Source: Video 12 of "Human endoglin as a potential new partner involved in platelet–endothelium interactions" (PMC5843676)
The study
The authors test whether endoglin, a transmembrane glycoprotein of endothelial cells that is absent from platelets, plays a part in platelet adhesion to endothelium, using coated surfaces, cultured cells, patient platelets and mice.

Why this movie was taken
It is one of four (Videos 9-12) of washed human platelets in flow chambers coated with human aortic endothelial cells (HAEC). Across the set, HAEC are untreated, treated with endoglin siRNA, or silenced and then given an endoglin expression vector (rescue), with the chemokine CXCL12 as indicated. The text available does not say which condition this file shows; by order it may be the rescue, but this is unsure. Platelets carry calcein (green); the HAEC are not described as labelled. Platelets settled for 10 min without flow, then 2 dynes/cm2 was applied (2 min in the methods, 5 min in the video legend). Single panel, fluorescence microscopy, probably 10x; no scale bar. The printed clock runs from 0:00:00 to 0:02:04, over 86 frames.

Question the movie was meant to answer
How do platelets on the endothelial layer behave when flow is applied, and how many remain attached?

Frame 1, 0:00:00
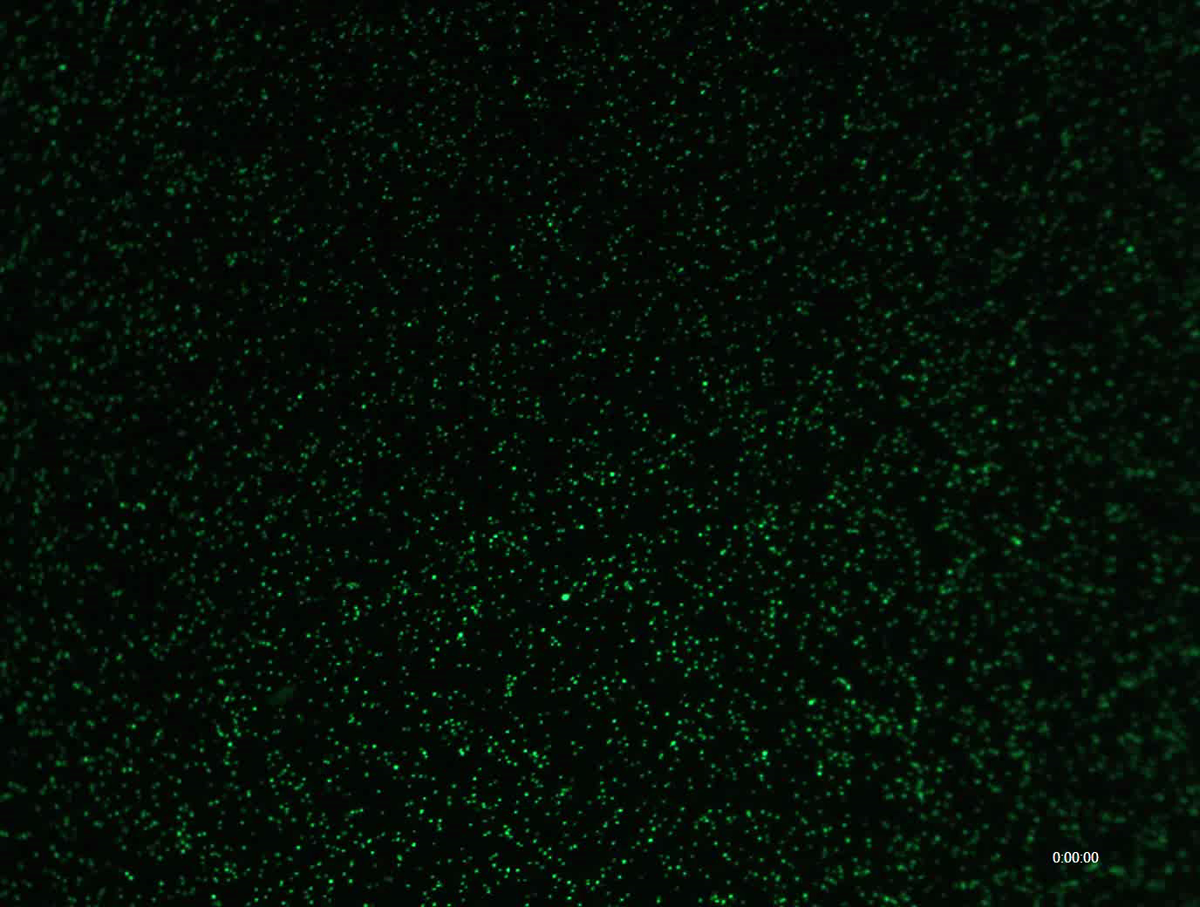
Thousands of washed human platelets rest on or just above a layer of aortic endothelial cells after settling without flow. Calcein is retained by platelets with intact membranes, so each point is probably one platelet; the unlabelled endothelium beneath is invisible. The platelets are spread over the whole field, mostly singly, with short chains and a few brighter spots that may be small aggregates, so there is no sign of widespread clumping. Their dimmer, softer look toward the edges is probably uneven focus or illumination, not weaker attachment.

Healthy endothelium normally keeps platelets off with its glycocalyx, nitric oxide and prostacyclin. When platelets are activated, for instance by CXCL12 through CXCR4, their integrins shift to a high-affinity state and can grip endothelial ligands. Human endoglin carries an RGD motif of the kind integrins recognise, making it a candidate ligand; whether this layer has normal, silenced or restored endoglin is not known.

This frame cannot separate bound platelets from those merely sedimented, since gravity alone would give this coverage. Flow at 2 dynes/cm2, a gentle stress by arterial standards, will make that distinction: unbound platelets should be swept off, while those whose bonds bear the drag should stay. This is therefore the baseline for judging retention.

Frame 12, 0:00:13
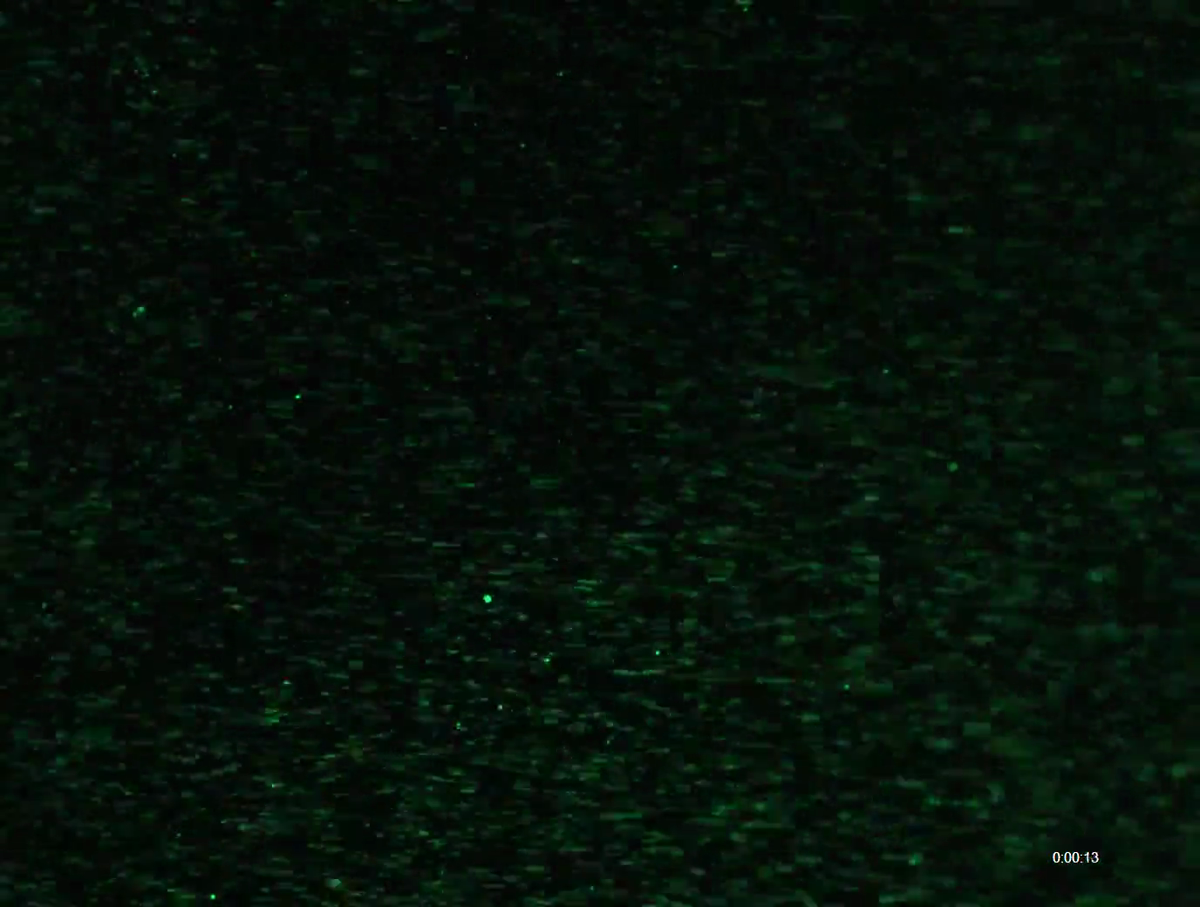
Flow has started, and almost all of the platelets have let go of the endothelium, which shows that gravity rather than load-bearing bonds was holding them. By 1 s the whole layer has already slid roughly ten platelet widths, although the points are still sharp, and only a few percent keep their places. The slide quickens over the next few seconds, the points become short smears by about 7 s and parallel streaks by 10-13 s, so drag probably built up as the flow ramped up. The dimming is not calcein loss: a moving platelet spreads its light along its path. Many streaks are probably platelets washed in from upstream.

A small minority, about one percent, stays sharp amid this traffic. Some seem to have held on from the settling period, but others are caught from the moving layer: a bright body stops at about 6 s and a single platelet at about 12 s, at sites where nothing had been fixed. The brightest spot, probably a small aggregate, rode about seven of its own widths downstream by 1 s and then nearly stopped, creeping only about half a width more by 13 s, as if new bonds had caught it; its identity across that first gap is uncertain. Integrin-endoglin binding could anchor such platelets, but these frames do not identify the ligand.

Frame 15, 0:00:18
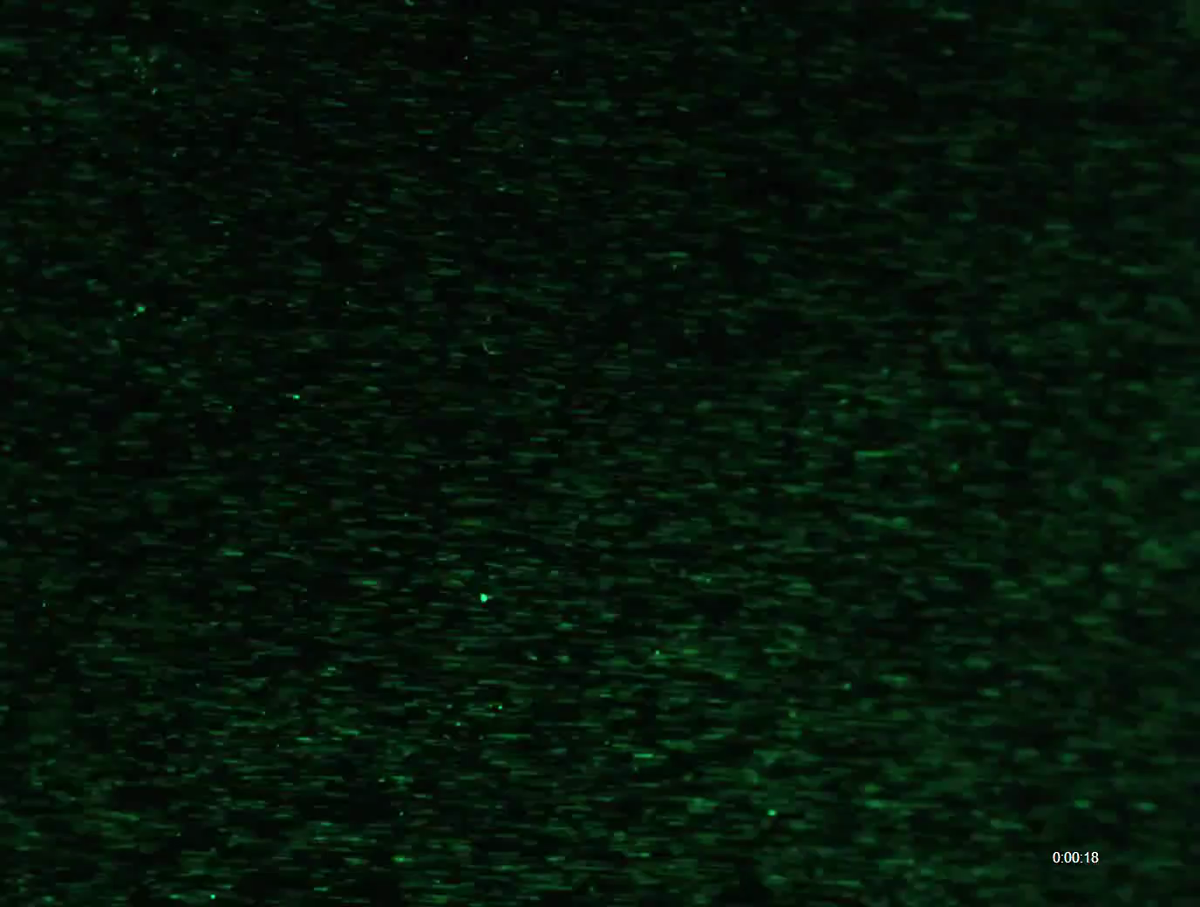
The flow is still carrying platelets across the endothelium, while a sparse minority withstands the drag. Parallel streaks fill the field throughout, so clearance is unfinished. They look crisper at 18 s, but this may be video compression and is not good evidence of more platelets or faster flow.

Several bound platelets keep their positions through all five seconds, even as others stream past, which fits firm arrest better than rolling. Others do not last: one that had held since the layer began to slide is gone by about 16 s, and a bright body caught at about 10 s has left by 18 s. Arrest is therefore graded, probably by how many bonds each platelet has made. Platelets that roll on short-lived bonds, as GPIb does on von Willebrand factor in other systems, would be expected to advance steadily. Activated integrins gripping endothelial ligands, perhaps including endoglin, could hold the still ones, though arrest alone does not identify the bond.

The brightest platelet or small aggregate barely moves until about 16 s, then shifts about a quarter of its width downstream by 18 s. The bound platelets near it do not shift, so it is probably creeping or pivoting on its attachments. A new bright point upstream of it appears only at 18 s, so it cannot yet be called a capture.

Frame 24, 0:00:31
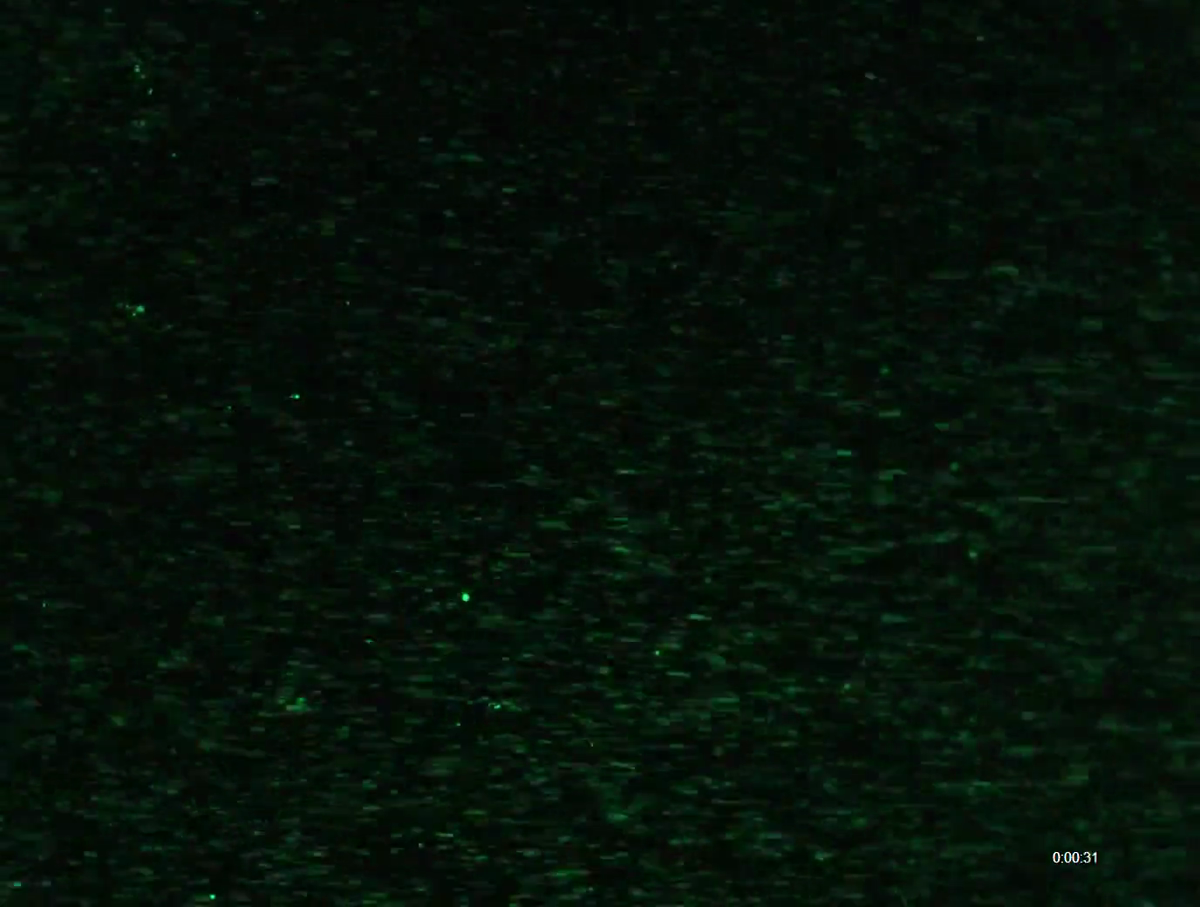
The flow is draining the pool of unattached platelets while the bound minority holds on. By 31 s the streaks are sparser and dimmer, yet several arrested platelets keep both position and brightness, so fewer cells in transit explains this better than calcein bleaching. Little further detachment is evident among those that can be followed.

The brightest platelet or small aggregate does move: it creeps about two of its own widths along the flow axis between 18 and about 24 s, then stays put to 31 s. Its neighbours do not shift, so this is not stage drift, and it supports reading the tiny shift at 18 s as creep. Probably some bonds broke or a membrane tether stretched before enough integrin bonds shared the drag to stop it; whether endoglin is the ligand remains unknown.

The bright point new at 18 s is gone by 21 s, so it was a passing or briefly tethered platelet, not a stable capture. Retention so far looks sparse.

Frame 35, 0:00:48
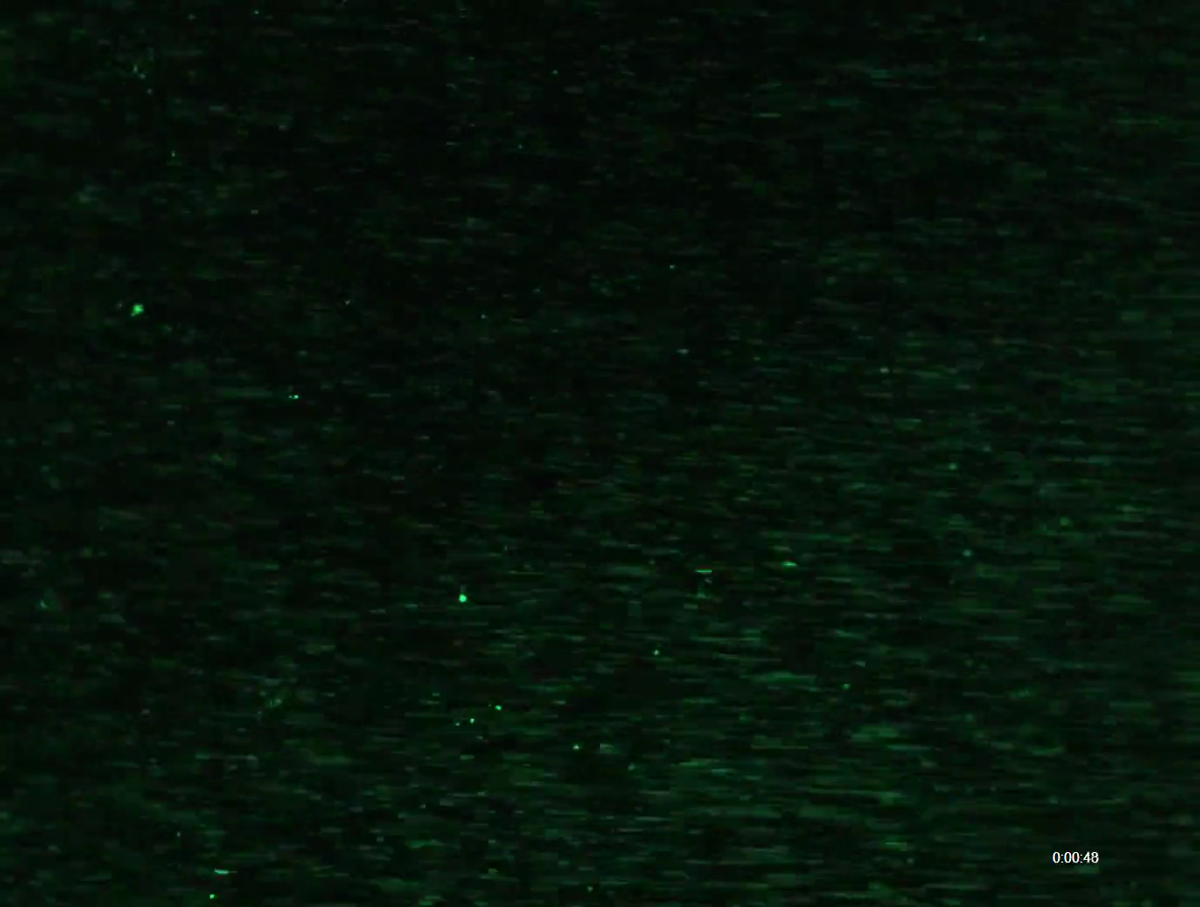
The endothelium gains platelets even while others stream past: at about 37 s one is caught beside two already bound, at a site that was empty a second earlier, and it holds to 48 s. Contact during flow can therefore build load-bearing bonds, without the long static settling. At about 39 s another bright body, which had been steady, brightens by about half in one step and looks larger, while neighbours do not brighten; probably one or more platelets joined it, by binding either to it or to the endothelium alongside. Loss continues too: one single platelet that had held since the start of flow is gone at 48 s.

Platelets in transit appear to move faster. From about 42 s, and most clearly at 48 s, their streaks lengthen. Flow may have risen, or more of the platelets in view may be travelling farther from the wall, where fluid moves faster; a change in exposure could look similar. The traffic thins until about 36-39 s and then recovers, so the draining I described at 31 s is not steady.

The brightest platelet or aggregate stays essentially in place, so its creep has stopped for now. Upstream of it, a point dimly present since about 36 s becomes three times brighter at 45 s and holds at 48 s, probably because a second platelet joined or replaced the first.

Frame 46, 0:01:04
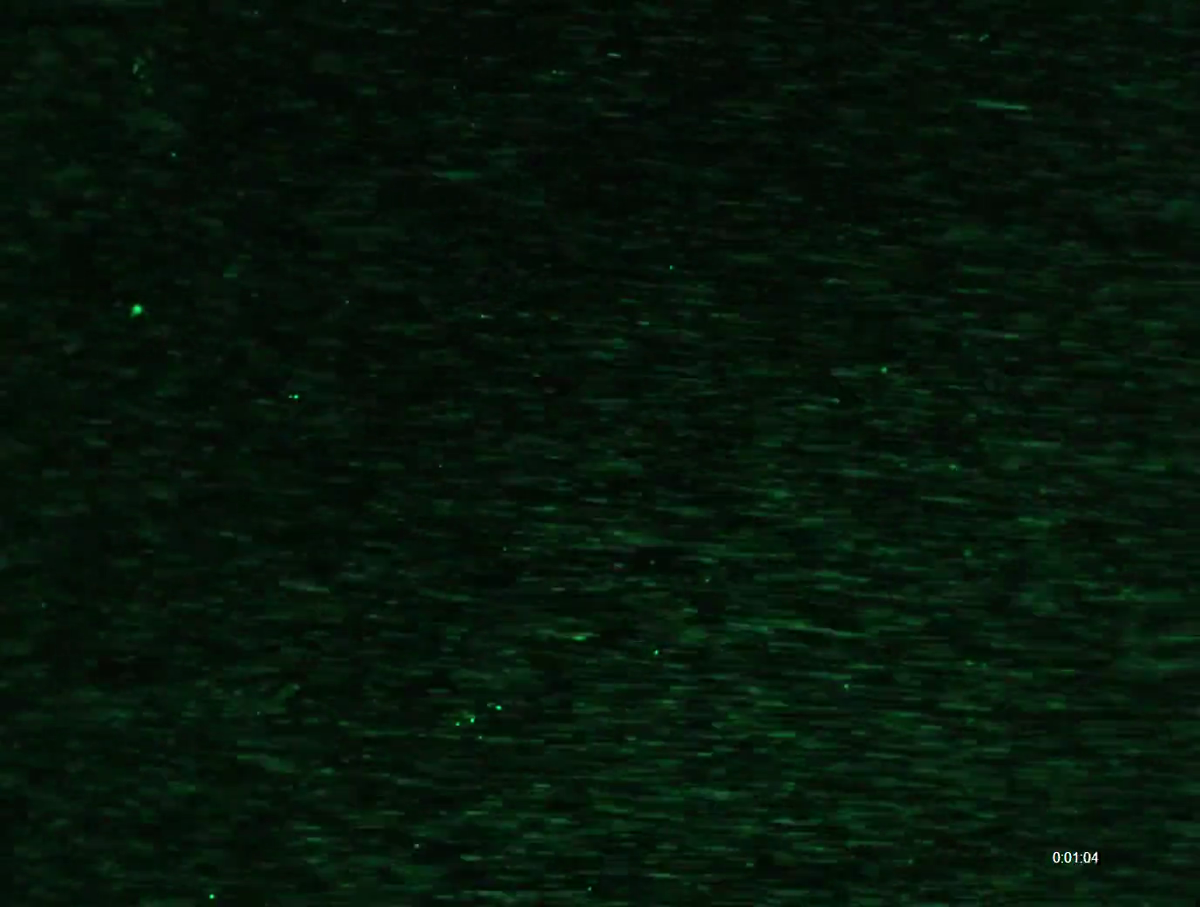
The endothelium keeps most of its small bound population, but arrest proves reversible. The brightest body, the one that crept earlier, shifts about one of its widths downstream between 48 and 51 s, stays put until about 58 s, shifts about another width by 60 s, and is missing from 61 s. Neighbours still bound do not move, so it detached: perhaps a few bonds failed, it was held briefly by those remaining, and then these gave way too. A larger body also catches more drag. Holding still for many seconds therefore does not guarantee lasting adhesion.

It does not leave alone. The bright single upstream of it, which had brightened at 45 s, fades at about 61 s and is gone by 63 s, and two dimmer singles elsewhere are lost between about 60 and 63 s. Such bunching could come from a brief flow disturbance, but the streaks show no matching lengthening, so chance cannot be excluded. The other bright body, the cluster with the member caught at 37 s, and several scattered singles keep their places, so their bonds still bear the load; whether endoglin is among the ligands remains unknown.

Long transit streaks persist throughout, so platelets keep arriving, yet few clear new captures follow. Many passing platelets probably never touch the wall or bind too weakly to stop.

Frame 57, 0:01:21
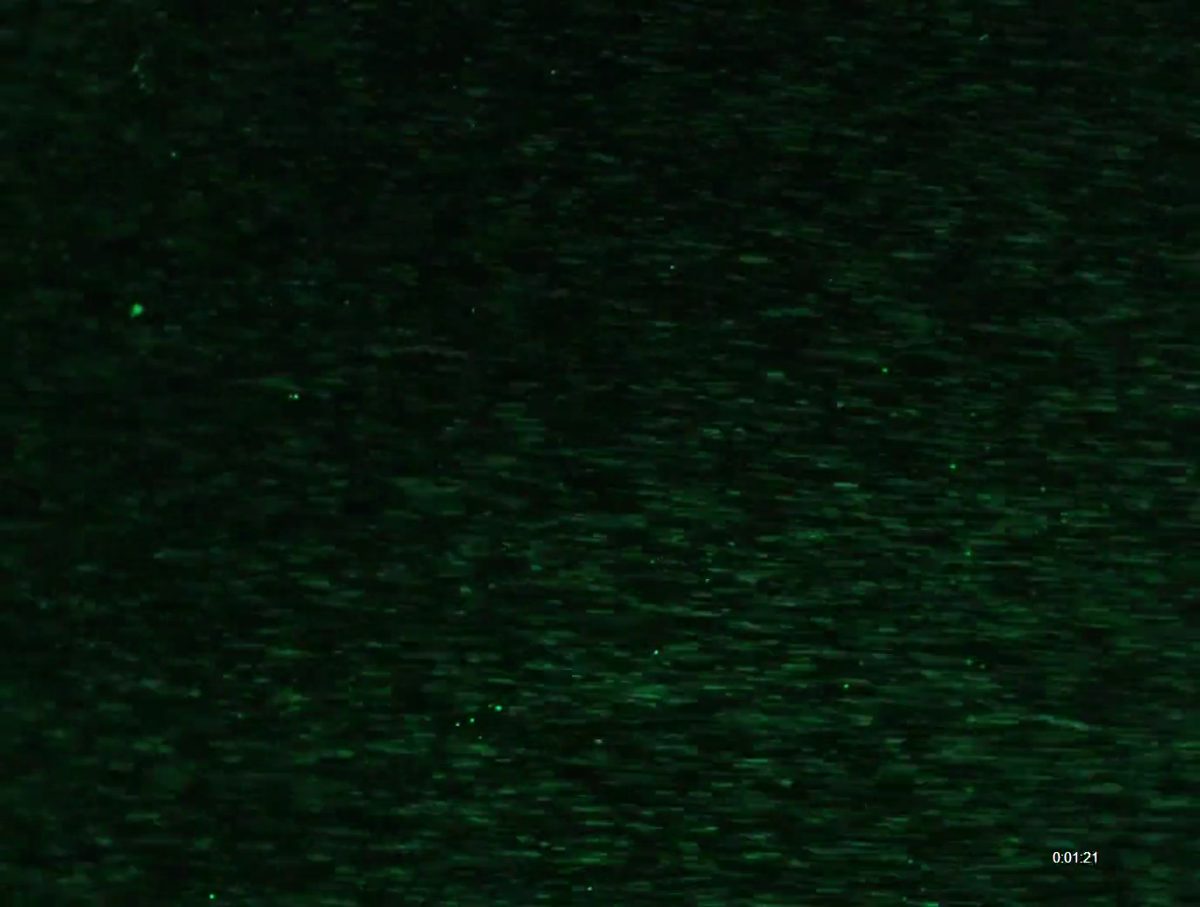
Most of the bound platelets hold, but one single platelet has begun to creep. It had kept its place for about 40 s, then from about 74 s it slips, reaching a little more than one of its own widths by 81 s, mostly downstream and slightly sideways, while its neighbours stay still. It remains attached as it goes, so its bonds are probably breaking and re-forming, or it is shifting on a stretched tether. The bright body, the close pair, the main members of the small cluster and several scattered singles keep their places, which suggests that they hold enough bonds to share the drag. Integrin bonds may also be strengthening with time, but the movie cannot show that, nor whether endoglin is the ligand.

Several singles look clearer at 81 s, but most were already faintly present in the same positions. Focus has also sharpened on the upstream side since the first half-minute, so clearer points there are not good evidence of fresh captures. The platelets lost at 60-63 s have not come back into view at their sites, which confirms that they detached rather than being hidden by traffic.

A bright spot at 75 s is gone by 78 s, so it was passing or only briefly tethered. Platelets keep arriving, yet I can confirm no lasting new adhesion in these 17 s.

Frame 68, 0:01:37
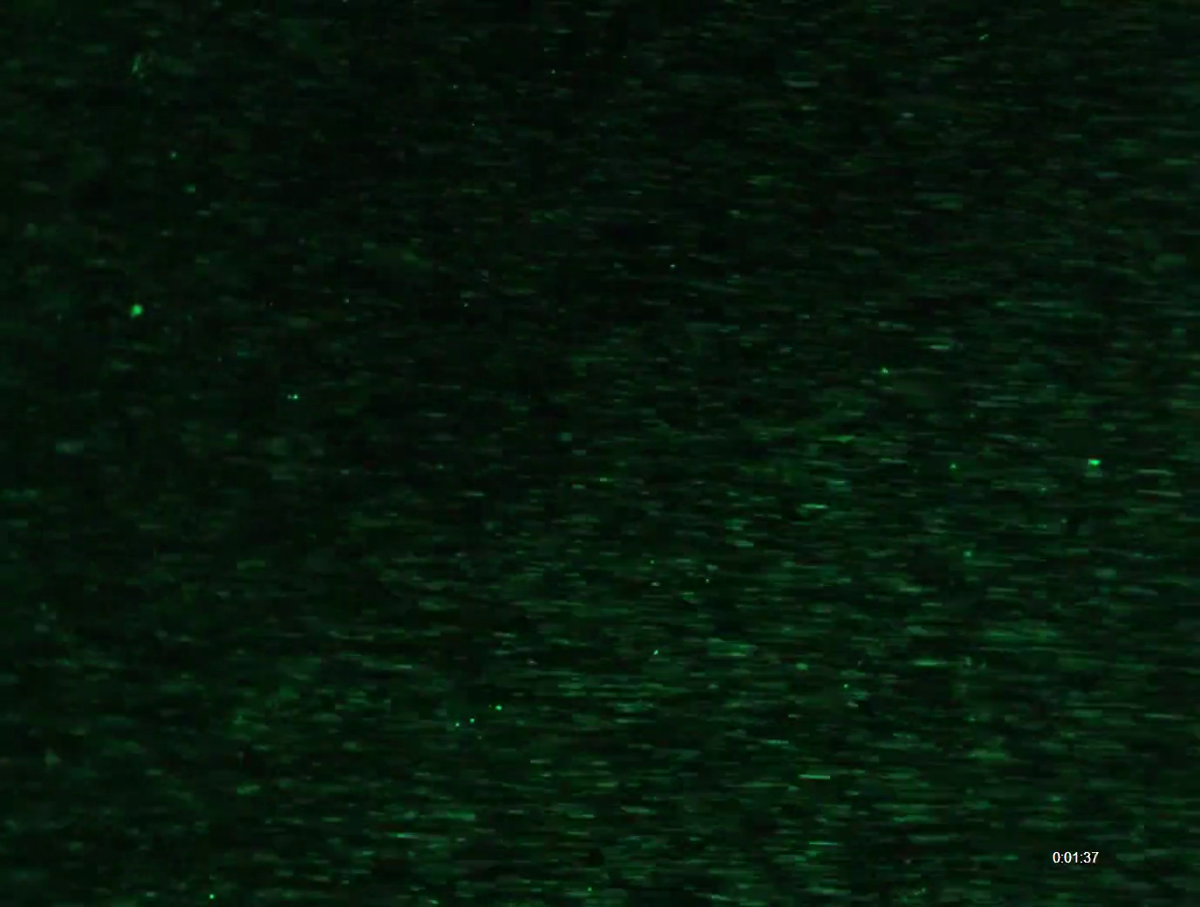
The endothelium keeps most of its small bound population for another 16 s, though a few bonds give way. The creeping platelet slips on by about two more of its widths, still attached and now more slowly. Two dim singles are lost, one at about 88 s and one at about 91 s, and their sites stay empty. The bright body, the close pair, the three main members of the small cluster and several scattered singles end in the same positions, so their attachments outlast the sustained drag. Some, including the pair, fade at about 90 s and reappear in place a second later; passing platelets or compression probably hid them.

Transit streaks stay plentiful, yet I can confirm no new lasting adhesion in this interval. A bright, slightly elongated platelet or aggregate appears on the upstream side only at 97 s and may simply be passing. Platelets in flow probably touch the wall too briefly, or too rarely, to form enough bonds. Static settling is not essential, since several of the bodies still bound were caught after flow began, but others have held since its first seconds. Without the treatment's identity, this says nothing about endoglin's share.

